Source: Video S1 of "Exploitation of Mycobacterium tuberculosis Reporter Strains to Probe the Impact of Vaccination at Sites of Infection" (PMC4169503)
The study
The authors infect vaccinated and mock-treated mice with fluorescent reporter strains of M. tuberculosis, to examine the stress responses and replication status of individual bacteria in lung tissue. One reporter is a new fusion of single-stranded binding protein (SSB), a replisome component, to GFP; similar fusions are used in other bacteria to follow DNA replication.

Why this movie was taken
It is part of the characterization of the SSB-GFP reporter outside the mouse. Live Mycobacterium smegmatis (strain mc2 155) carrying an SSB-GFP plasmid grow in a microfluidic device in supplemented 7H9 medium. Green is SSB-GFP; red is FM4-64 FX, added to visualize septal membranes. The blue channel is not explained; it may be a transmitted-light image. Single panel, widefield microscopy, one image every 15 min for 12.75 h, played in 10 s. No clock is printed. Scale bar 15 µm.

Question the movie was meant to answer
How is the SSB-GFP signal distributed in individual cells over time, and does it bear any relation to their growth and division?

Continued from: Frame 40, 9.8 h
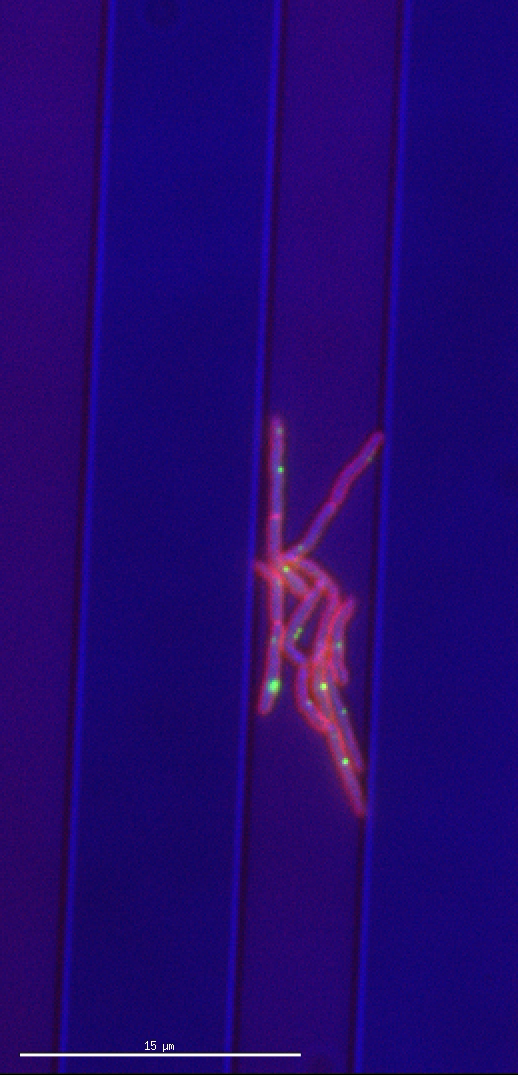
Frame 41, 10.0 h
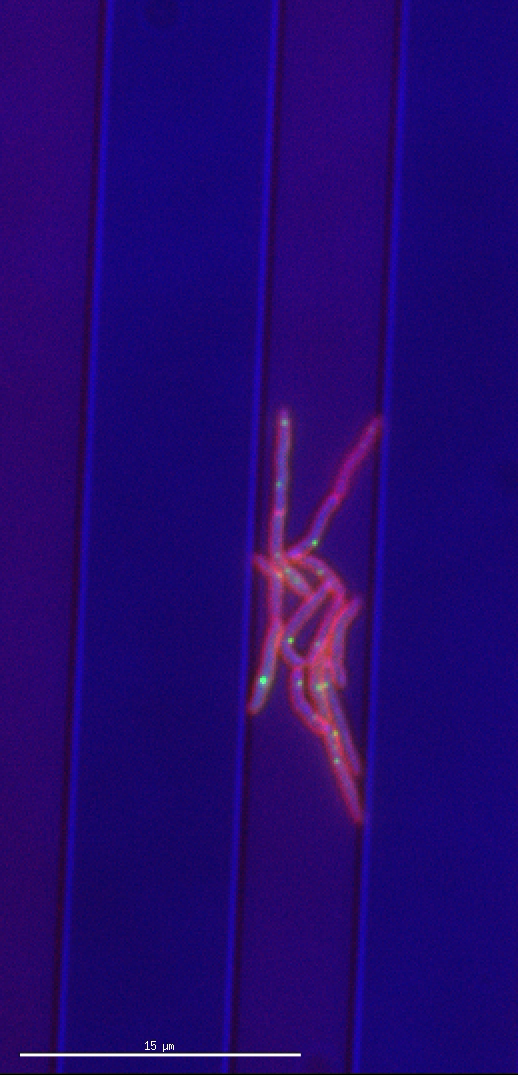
The proximal half flexes again at its division site. Its two compartments were bent by about 20° at 9.5 h and nearly in line at 9.8 h; now the bend is back to roughly 20° and the lower one's tip meets the wall, so the junction is a two-way hinge. In that compartment the unusually large SSB-GFP focus tightens, though it remains the brightest in the group, and the fainter focus near the septum is lost. Its total signal has not clearly fallen, so SSB has probably drawn closer together rather than left. That fits replisome clustering or a stalled fork, although neither can be told from SSB alone.

In the longer cell's distal half, the outer compartment's two foci move apart from about 2 to 3.3 µm, far more than it can have grown, suggesting separating replisomes or copied chromosomes.

The thrown half's outer arm lengthens by roughly 0.5 µm. Its focus nearer the fold brightens while the one beyond the septum fades, perhaps because its two halves differ in replication timing. At the edge of the lower group, the shorter cell's inner-half descendant loses the focus it held at 9.5 and 9.8 h. Paired foci among the overlapping lower cells cannot be assigned securely.

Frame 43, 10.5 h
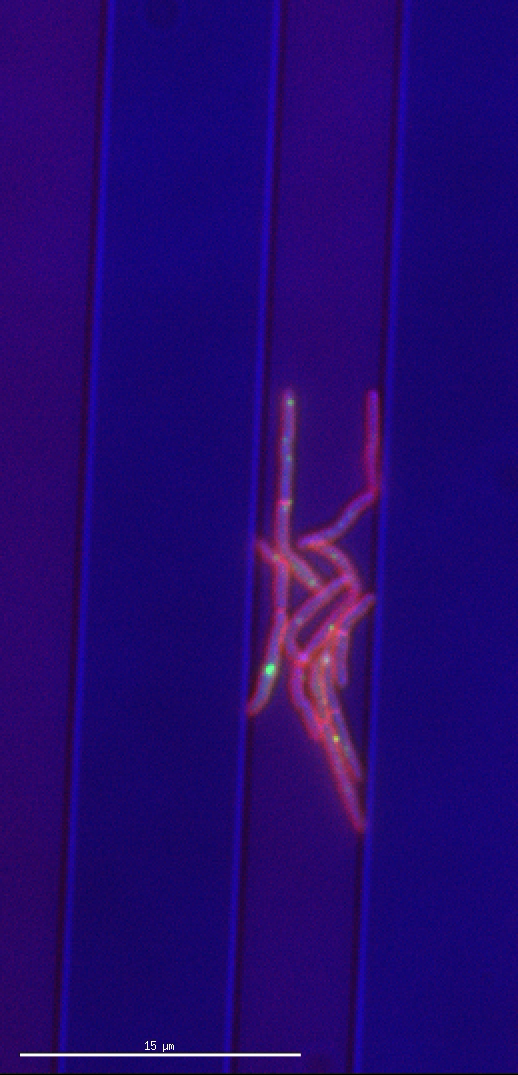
The thrown half's outer arm yields at its septum in steps: it is almost straight at first, then bends about 35°, then about 60°. The part beyond the septum gains roughly 0.5 µm and ends up lying along the wall. Continued growth against the wall could be buckling a compliant, perhaps partly torn, division site; a single snap fits less well. The SSB-GFP focus nearer the fold stays bright until the final step, then disappears, leaving only faint spots. That round may have ended, or the focus left the focal plane.

The shorter cell's inner-half descendants now divide. An FM4-64 band crosses the lower one at 10.2 h, and another crosses the one at the group's edge at 10.5 h, where no focus is visible. That cell lost its focus half an hour earlier, so it again septates between rounds.

The proximal half's large SSB-GFP focus swells again after tightening to a compact spot at 10.2 h, while most neighbouring foci stay small. Recurrent clustering or a persistent fork problem now seems likely.

In the longer cell's distal half, the outer compartment keeps its focus near the tip while the other elongates and then resolves into two fainter spots. Three foci could mean more than one round under way, or replisomes that have split.

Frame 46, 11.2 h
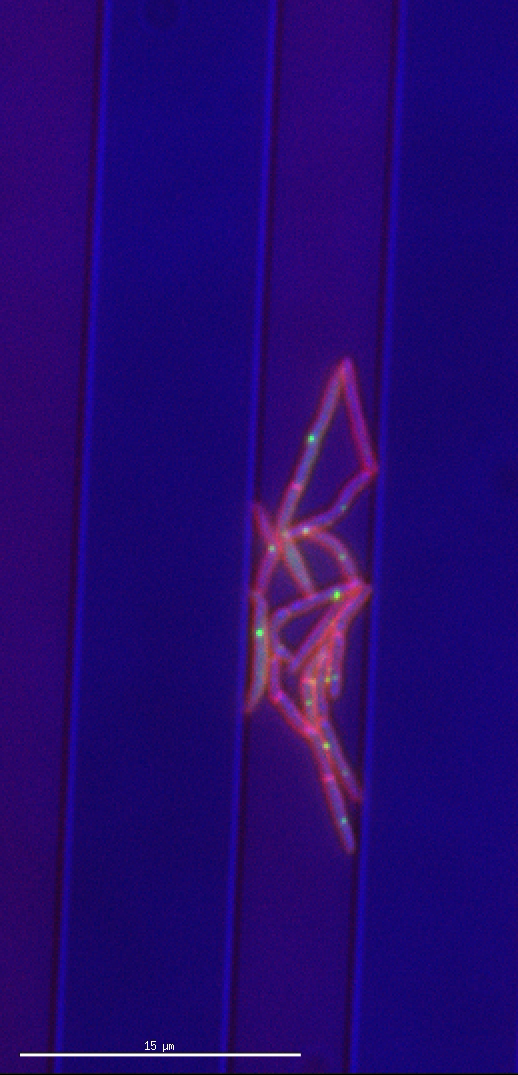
Several lower cells now divide. An FM4-64 band crosses the lowest cell, the lower sister's distal half, by 11.0 h, and an SSB-GFP focus appears beyond the band where none was distinct at 10.5 h; overlap obscures who owns the focus on the other side. The curved cell's transverse upper part gains a band at 10.8 h with a focus beside it, and its lower part kinks at a new FM4-64 spot, probably another yielding septum. At the group's edge, the cell that septated without a focus at 10.5 h shows one on each side at 10.8 h, a clear septum-then-focus sequence.

The proximal half's junction moves about 1 µm to the wall between 10.8 and 11.0 h and its bend reverses, with a step between the compartments, so this site is a loose hinge and perhaps partly separated. The lower compartment's focus becomes more compact again, favouring recurrent clustering.

In the longer cell's distal half, the outer compartment grows from about 6 to 7 µm, yet its three foci give way to one bright focus, weakening my case for overlapping rounds.

The thrown half's outer arm folds further until its tip meets that compartment's tip. Its inner focus returns at 10.8 h, so the loss at 10.5 h may have been only defocus.

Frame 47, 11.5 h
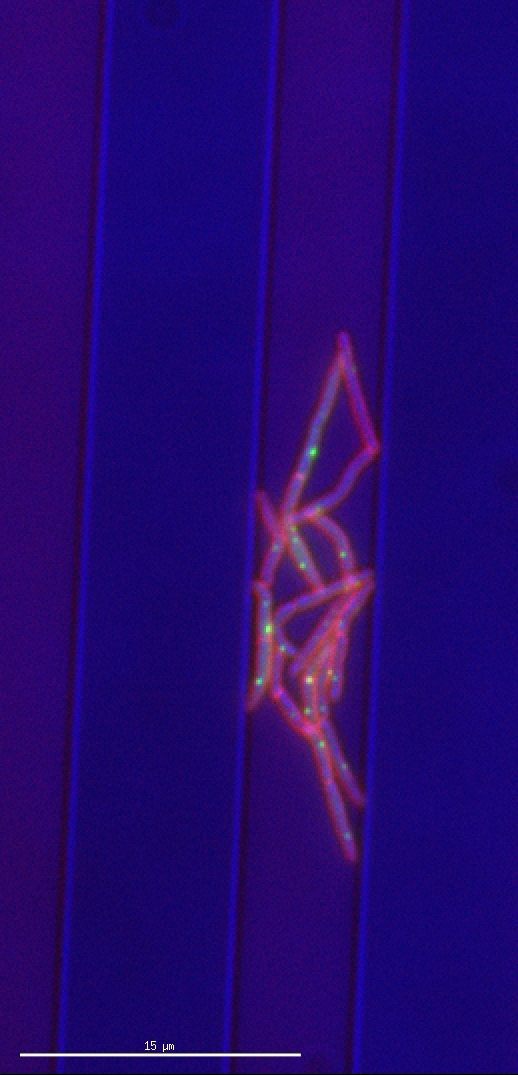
The proximal half's lower compartment, which carried a single bright SSB-GFP focus, now shows two bright foci nearly 3 µm apart and a fainter third, and a new FM4-64 septum crosses it between the two bright ones. Resolution into separate foci fits clustered replisomes moving apart, on sister chromosomes now being divided between daughters. It weakens my persistent fork-problem idea, though a touching neighbour could own one spot.

The distal half's inner compartment changes from mostly diffuse SSB-GFP to two or three small foci below the crossing, perhaps forks becoming active. Foci among the overlapping lower cells are also crisper, so better focus may contribute. Yet the bright focus in the transverse cell near the opposite wall is lost to faint spots, so focus alone cannot explain every change. The distal half's outer compartment keeps one bright focus, now about 1 µm closer to its septum.

The thrown half's folded arm slides about 1 µm along the wall, and its tip now crosses the neighbouring tip instead of meeting it. Growth probably drives this, with the lowest cell also extending slightly.

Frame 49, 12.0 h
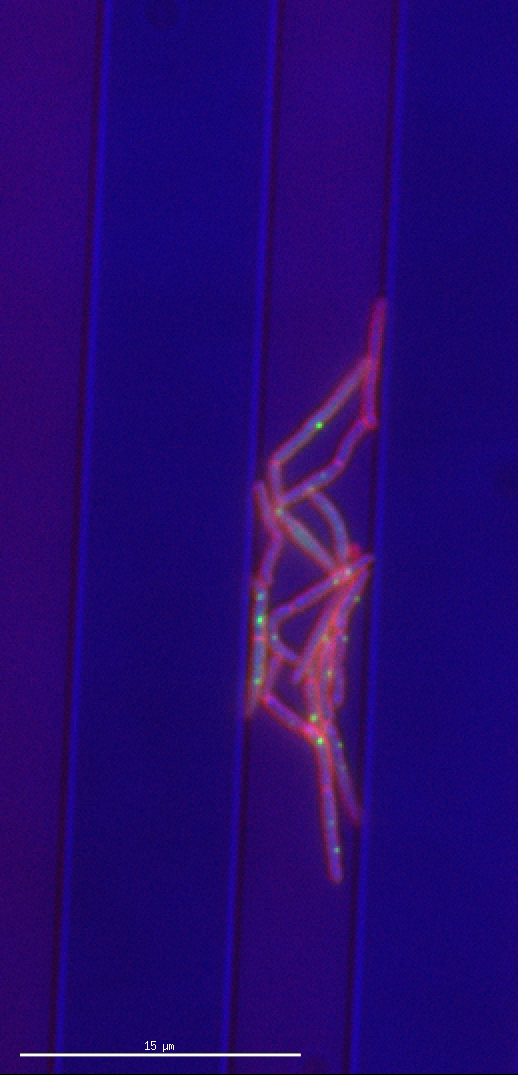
The distal half's septum yields as a hinge in one step: its two compartments are almost straight at 11.5 h, bent about 50° by 11.8 h, then hold that angle. This is the movie's best match to mycobacterial snapping, although the outer compartment also swings to the wall, so flow or a push from the thrown half's arm could contribute. Its SSB-GFP focus shifts from about 1.5 to 3 µm from the septum without obvious lengthening, so the replisome moves.

The proximal half's lower compartment keeps its separated foci on either side of the FM4-64 septum, which is sharper by 11.8 h. This again favours copied chromosomes being shared between daughters over damaged forks. In the thrown half's arm, another probable septum appears at a kink beside a faint focus, while the part beyond the fold loses its last faint spot.

Below the crossing, small foci give way to diffuse SSB-GFP, so my suggestion of newly active forks was premature. The lowest cell extends by roughly 0.7 µm, with foci persisting on both sides of its septum.

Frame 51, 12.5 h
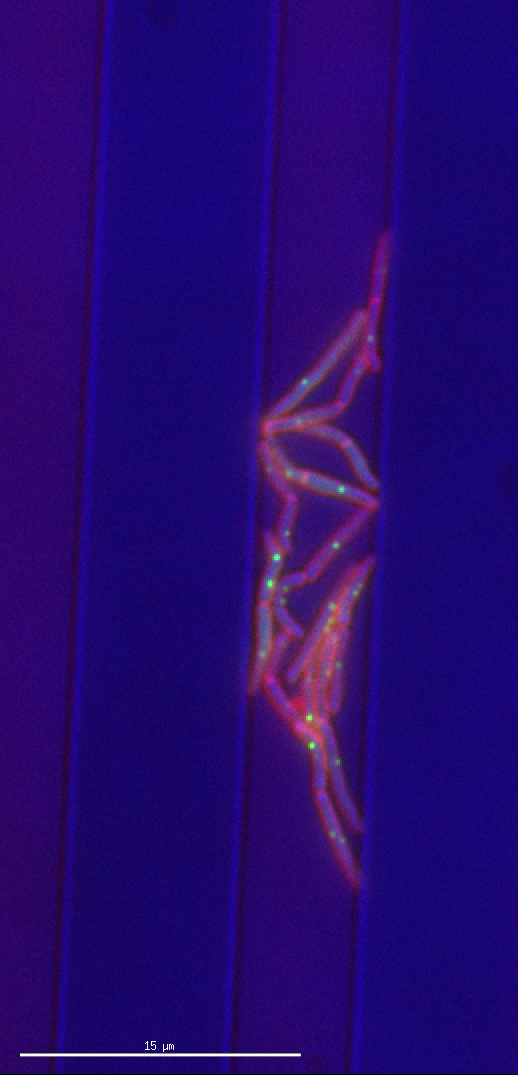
The cluster comes partly uncrossed, probably as growth pressure between the channel walls is released, with flow possibly helping. Its uppermost cells move about 2.6 µm along the channel by 12.2 h and nearly 1 µm more by 12.5 h, while the lower ones barely shift. A gap opens at the old crossing, so those cells were only in contact there. One overlapping SSB-GFP focus now clearly belongs to the cell leading down from the opposite wall.

The distal half's hinge bends further as it reaches the wall. Its inner compartment now divides: at 12.2 h a bright focus lies beside an FM4-64 septum while the other side is diffuse, and a focus appears there by 12.5 h. The end of the thrown half's arm divides too and shows the order most cleanly. No focus is visible at 12.0 h or when its septum appears at 12.2 h, then a faint focus stands on each side at 12.5 h. Its inner end now projects as a blunt tip beside the fold, so that older division site has probably separated. The arched cell above also gains a septum, but no distinct focus, so it may be between rounds.

The lowest cell's outer part flexes slightly at its septum, and its focus resolves into two, perhaps separating replisomes.

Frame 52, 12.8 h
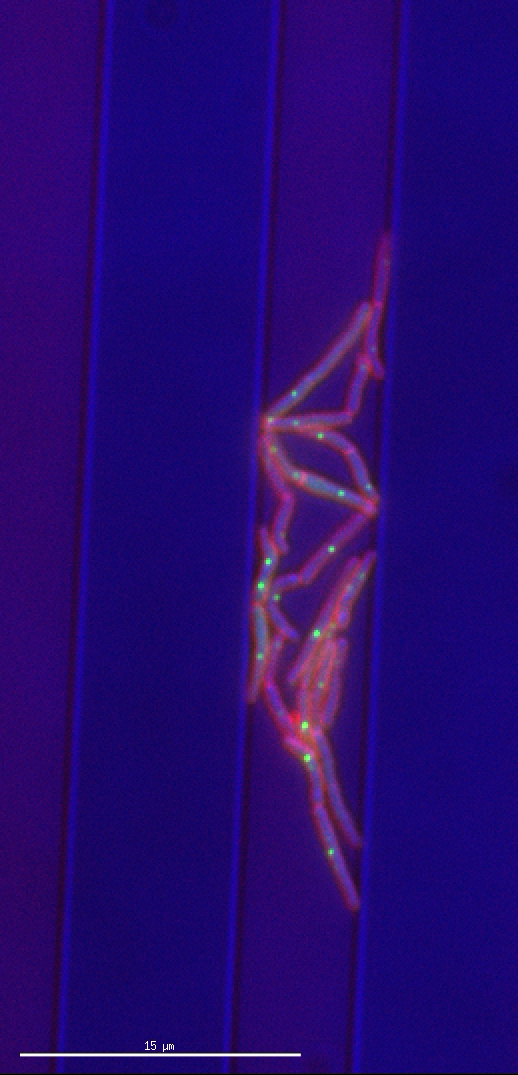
The arched cell probably starts a new round of replication in both daughters: its halves had no distinct SSB-GFP focus at 12.5 h, and now one sits on each side of the FM4-64 septum. This supports my reading that it was between rounds, although foci returning to focus could look similar. In the thrown half's arm, the faint foci on both sides of the newest septum persist.

The lowest cell now shows a blunt end beside its former neighbour, so their old division site has probably separated. It slides about 0.7 µm and its tip advances slightly more, suggesting some growth as well. Its two outer foci become one, as do several small foci in the bundle, so splitting is reversible, as known for M. smegmatis replisomes (PMC6761567), and need not mean segregating chromosomes. Near the arched cell, another hinge bends from roughly 45° to 70°.

Over the movie, foci commonly fade before septation and return in each half around or after it, at times particular to each cell. A focus-free gap is not universal, so SSB-GFP tracks the replication cycle suggestively, without directly measuring DNA synthesis.

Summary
*M. smegmatis* elongates, copies its chromosome, builds a septum and often stays attached to its sister afterwards. SSB-GFP gathers at single-stranded DNA, mainly at replisomes, while FM4-64 marks septa. One joined pair, about 8 to 9 µm long, becomes a tangle of about two dozen compartments, though overlap prevents an exact count.

The pair folds at its septum and is carried to the opposite wall by 0.5 h, probably by flow. SSB-GFP foci are lost by 1.8 h, septa appear at 2.0 and 2.5 h, and foci are back in both halves by 2.0 and 3.0 h. The longer cell's halves divide again at about 4.5 and 5.0 h, the shorter cell's thrown half at 5.8 h and its inner half at 6.2 h. Further divisions from 7.7 h are unsynchronized, and some compartments have foci before or during septation. Division sites bend repeatedly, and several sisters probably separate. By 12.8 h most traceable cells have one or two foci, while others have mainly diffuse signal.

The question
The movie answers the question partly. SSB-GFP usually forms one or two small foci per compartment against a weaker diffuse signal, and these foci move, brighten, split, merge and disappear. Their distribution is related to division. Foci are absent or faint around the septa at 2.0, 2.5, 4.5, 6.2, 10.5 and 12.2 h (the thrown half's arm), then stand in both halves, usually within about half an hour. That suits the half hour of dispersed replisome signal reported between rounds (PMC6761567). Divisions at 5.8, 7.7, 8.2 and 8.8 h already have foci, so the gap is not universal; some M. smegmatis cells are known to start a new round before dividing (PMC5871693). Elongation continues with or without visible foci. Fifteen-minute sampling, defocus and overlap limit the timing, and nothing here measures DNA synthesis directly.

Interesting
1. Division sites bend gradually and sometimes reverse, as at 3.2 to 4.2 h, 5.8 to 7.0 h and 9.5 to 11.0 h. Sisters are known to snap within milliseconds and stay joined by a hinge (PMC4999543), so the slow movement may be that hinge flexing afterwards, or a wall tearing slowly. I am fairly sure of the hinging, less of its cause. Faster imaging with wall labels, with and without flow, would test this.

2. One SSB-GFP focus brightens from 8.8 h, swells at 9.8 and 10.5 h, becomes compact by 11.2 h, then resolves into separated foci on either side of a new septum at 11.5 h. Replisomes may cluster, or forks may stall and recover. Confidence is low because the brightest signal is clipped, neighbours overlap and fusion expression may matter. Co-imaging another replisome protein and a RecA reporter, using z-stacks and native-locus fusions, would separate these.

3. Related compartments take different times between septa: about 2.5 and 3.0 h in the longer cell's halves, 3.2 h in the thrown half and 3.8 h in its sister. Pole age or birth length could set each cell's cycle. The difference is likely, the cause a guess. Many lineages with pulse-labelled walls would test it.

